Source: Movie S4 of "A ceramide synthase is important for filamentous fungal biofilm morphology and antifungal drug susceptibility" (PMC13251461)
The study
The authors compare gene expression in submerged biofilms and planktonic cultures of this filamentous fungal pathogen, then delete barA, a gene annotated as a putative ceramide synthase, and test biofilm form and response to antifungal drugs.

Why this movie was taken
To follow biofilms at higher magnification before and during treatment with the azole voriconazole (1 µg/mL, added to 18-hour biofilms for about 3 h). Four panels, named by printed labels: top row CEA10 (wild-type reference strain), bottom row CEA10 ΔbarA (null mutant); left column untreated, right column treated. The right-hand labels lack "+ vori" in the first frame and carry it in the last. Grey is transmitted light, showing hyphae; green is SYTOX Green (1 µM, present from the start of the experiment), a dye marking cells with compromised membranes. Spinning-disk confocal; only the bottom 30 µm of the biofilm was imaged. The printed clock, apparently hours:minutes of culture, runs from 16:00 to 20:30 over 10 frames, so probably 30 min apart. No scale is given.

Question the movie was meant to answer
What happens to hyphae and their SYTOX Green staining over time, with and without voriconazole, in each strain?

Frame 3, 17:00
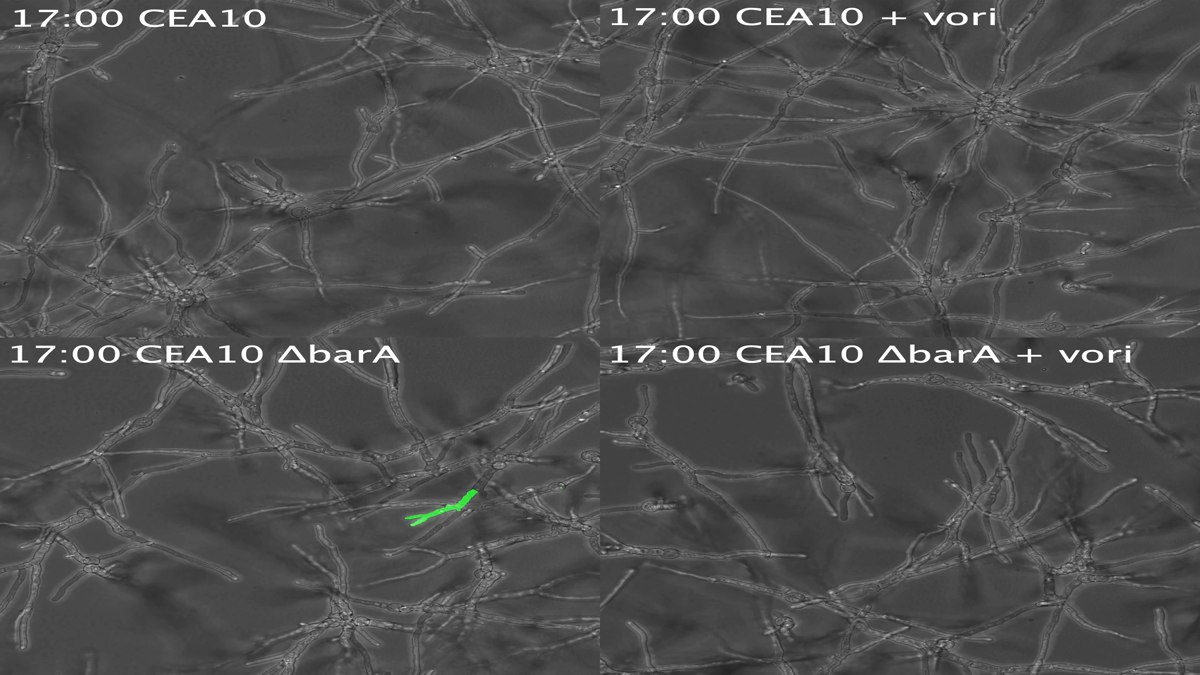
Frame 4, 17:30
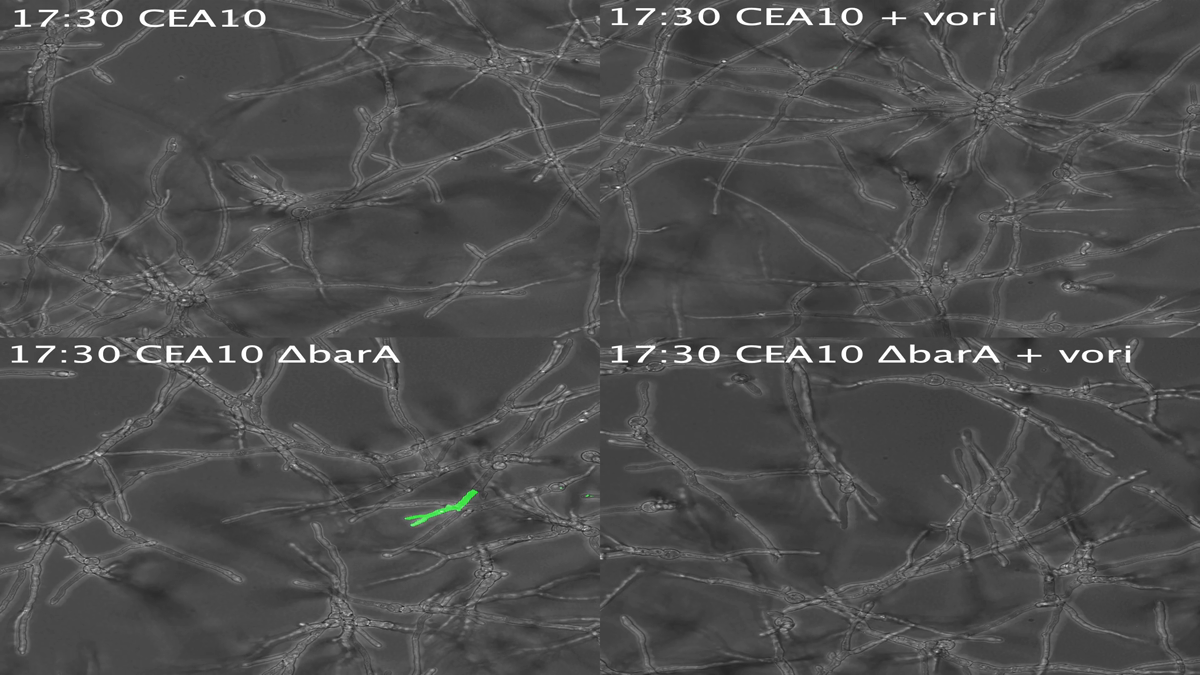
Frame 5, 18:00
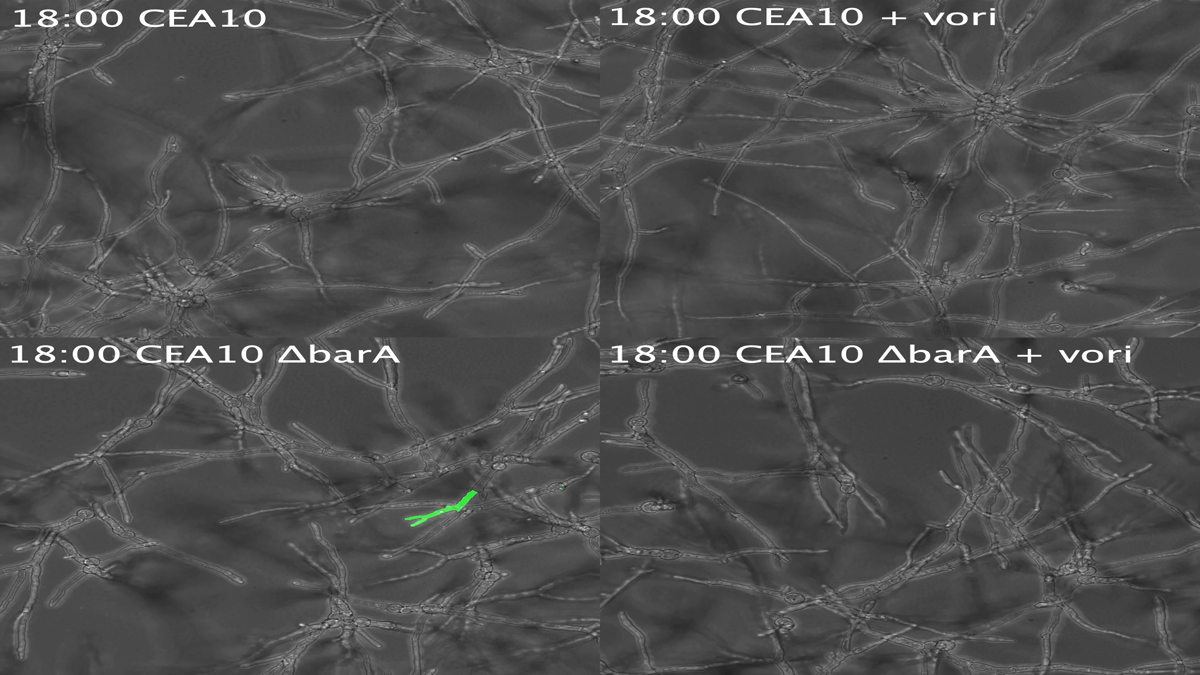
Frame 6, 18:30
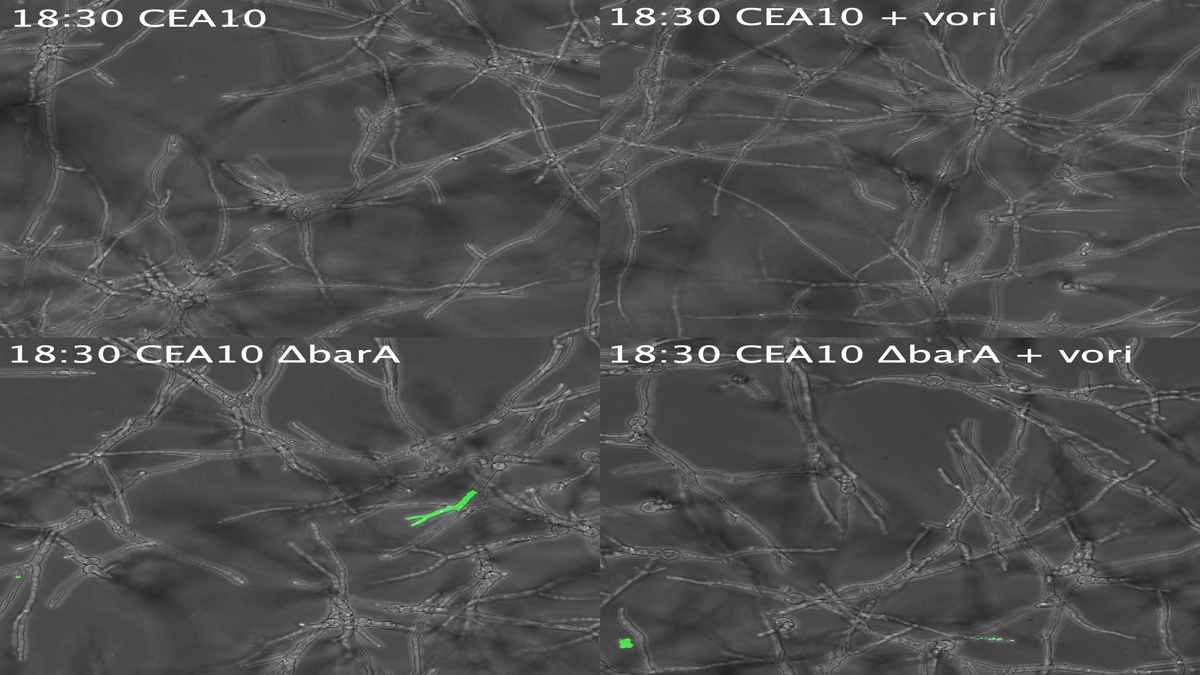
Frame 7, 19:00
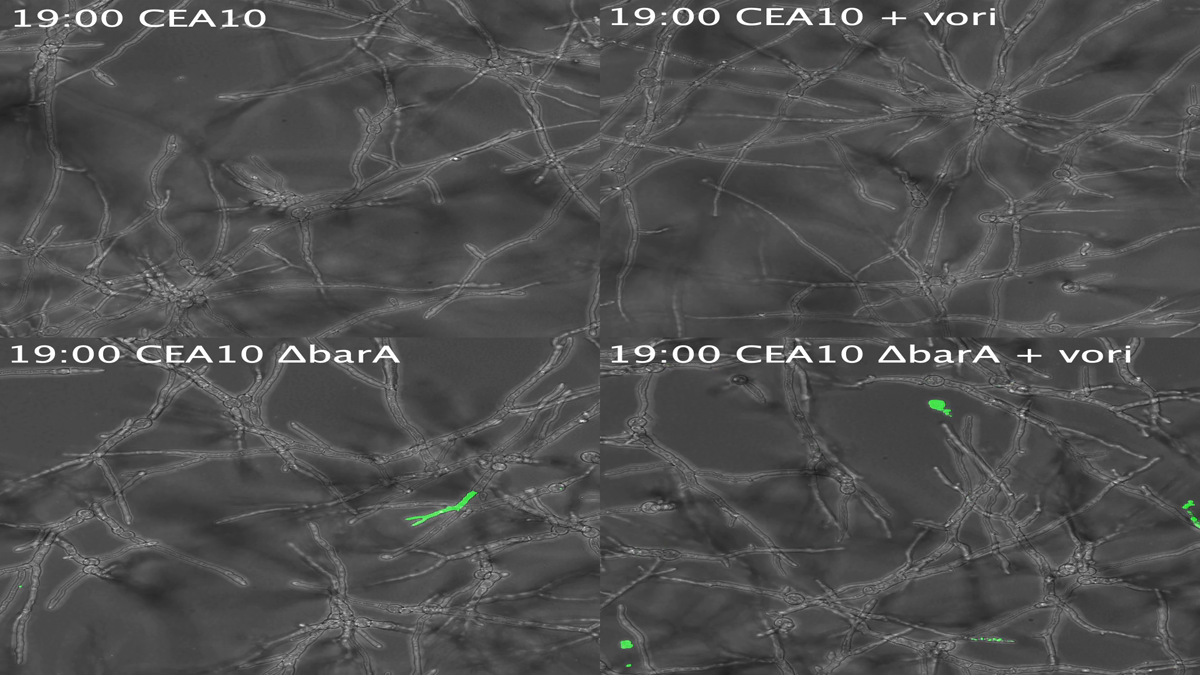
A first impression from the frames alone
Wild type stops growing but keeps its barrier; the mutant keeps growing and then dies. The frames show treated wild-type tips nearly still by 17:00–18:00 while several untreated wild-type tips still lengthen. Some treated ΔbarA tips advance until about 19:00–19:30, overlapping the first deaths. Growth arrest and death are therefore separable. Inference: ΔbarA may fail to enter a protective arrest, or continued expansion may load a failing membrane and wall. Few tips were followed and some leave focus.

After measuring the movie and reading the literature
Drugged mutant hyphae keep growing before bursting
In two movies of mould biofilms, hyphae near the bottom slowed sharply in wild type with or without the antifungal and in untreated mutant, but mutant hyphae given the drug kept lengthening and branching for hours while some began to burst.

What cannot be tested comes first: there is one field per condition, no vehicle control that I could find, no complemented strain in the movies, and no oxygen reading. The cause of what follows is therefore inferred.

The first reader saw treated wild-type hyphae stop while treated ΔbarA hyphae grew on and died. Half of this is robust; the other half is read against the wrong baseline. I registered each panel and measured new hyphal texture at each half-hour step. By 17:30-19:30 growth in treated CEA10 wild type is about 5% of its pre-drug rate, but untreated wild type is at 6% and untreated ΔbarA at 17%. Treated ΔbarA is at 58%. In AF293 (Movie S3) treated ΔbarA is at 60% and the other three panels at 2-11%. So growth persists in 2 of 2 treated mutant panels and 0 of 6 others. Composites show advancing tips and new side branches in the treated mutant. The result survives exclusion of areas near SYTOX, which first appears at 18:30 in CEA10.

The stillness of treated wild type thus cannot be credited to voriconazole, and ΔbarA does not simply lack an arrest. The unusual state requires drug and mutation together. I favour lower oxygen and nutrient demand in an injured biofilm; XTT loss and SYTOX through the height fit.

Several results go against me. Growth diverges before visible SYTOX. Shading, my proxy for overhead growth, disagrees between movies. In CEA10 the treated mutant was already the fastest-growing panel before drug, though in AF293 it was not. It also slows in AF293 and loses texture as well as gaining it. In Movie S2 untreated growth continued to about 24-25 h on its own clock, so the 17:30 slowing is not fixed by age and may partly reflect handling at drug addition, when several panels jump. A failed quiescence response also remains open; the authors raise ceramide-controlled basal quiescence.

The idea that expansion bursts hyphae failed its test: SYTOX objects were no nearer new growth than chance, though that test is weak.

The paper reports lysis and a fungistatic-to-fungicidal shift, and Fig 6F gives end frames only. The nearest paper opened shows voriconazole repressing young wild-type hyphae within 1 h and killing after at least 2.5-3 h. Separation of stasis and killing is known; what remains new is continued basal growth in treated ΔbarA against slowed controls.

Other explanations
1. Less mature or sparser field or well for treated ΔbarA (25%). For: one field each; S4 treated ΔbarA had the highest pre-drug gain (1.97 against 0.49-1.07). Against: in S3 its pre-drug gain (1.00) was below untreated ΔbarA (2.13) and WT (3.15).
2. ΔbarA fails to enter a protective, quiescence-like arrest under azole (15%; the first reader's idea, narrowed). For: the authors suggest C18 ceramides may govern basal quiescence. Against: untreated ΔbarA slows, so it does not lack an arrest outright.
3. Handling or imaging stops growth in the other panels (about 10%). For: several panels, treated and untreated, jump by about 2 px at 16:30-17:00, when drug is added, and the slowing follows; S2 shows no slowing at that clock time. Against: it does not explain why treated ΔbarA escapes in both movies.
4. Voriconazole itself causes the WT stillness (under 10% as main cause). It represses young WT hyphae within 1 h, and an added effect cannot be excluded, but untreated WT falls equally here.
5. Lysis, drift or focus artefact (under 5% as the whole explanation): registration, SYTOX exclusion, and branches visible by eye; pre-drug growth is a positive control.
Separate claim, growth causes bursting: the test came out against it. SYTOX objects were no closer to recent growth than random placement on hyphae (median 11.2 px, null 6.7, 95% range 3-12, 35 objects in S4; 12.6 px, null 6.4, range 0-14.3, 11 objects in S3). The only case in favour is one advancing tip that stained at 18:30.

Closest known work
Nearest paper opened: PMC6078979. In young A. fumigatus WT hyphae voriconazole represses growth within 1 h, hyphae survive at least 2.5-3 h before death, and respiratory-chain mutants are growth-inhibited yet spared at lower inhibitory concentrations. Same: inhibition and killing are separable. Left as new: continued basal growth and branching before and during lysis in treated ΔbarA biofilm, while untreated ΔbarA and both WT conditions slow.
PMC12724364 (opened): maturing CEA10 biofilms shift from respiration to fermentation as oxygen falls; relevant to basal slowing, with no azole growth imaging in the passages read.
Abstract openings only: PMC3084840 (Fusarium Bar1, loss of the sterol-rich tip domain, perturbed growth); PMC13343850 (iron starvation lowers MIC but raises hyphal azole tolerance); PMC11282106 (eburicol drives azole-induced wall patches).

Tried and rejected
Raw frame difference: confounded by stage shift at 16:30-17:00 and shading. Low-pass shading as a proxy for overhead biomass: inconsistent between movies. SYTOX proximity to new growth: no enrichment, medians larger than null in both movies. S2 as evidence for a fixed-age basal stop: it speaks against one, since growth continued to about 24-25 h by its clock, and crowding limits the metric late. Vehicle effect: no vehicle control in the passages read. Tip-by-tip 3D tracking: not possible from projected 30-min frames.

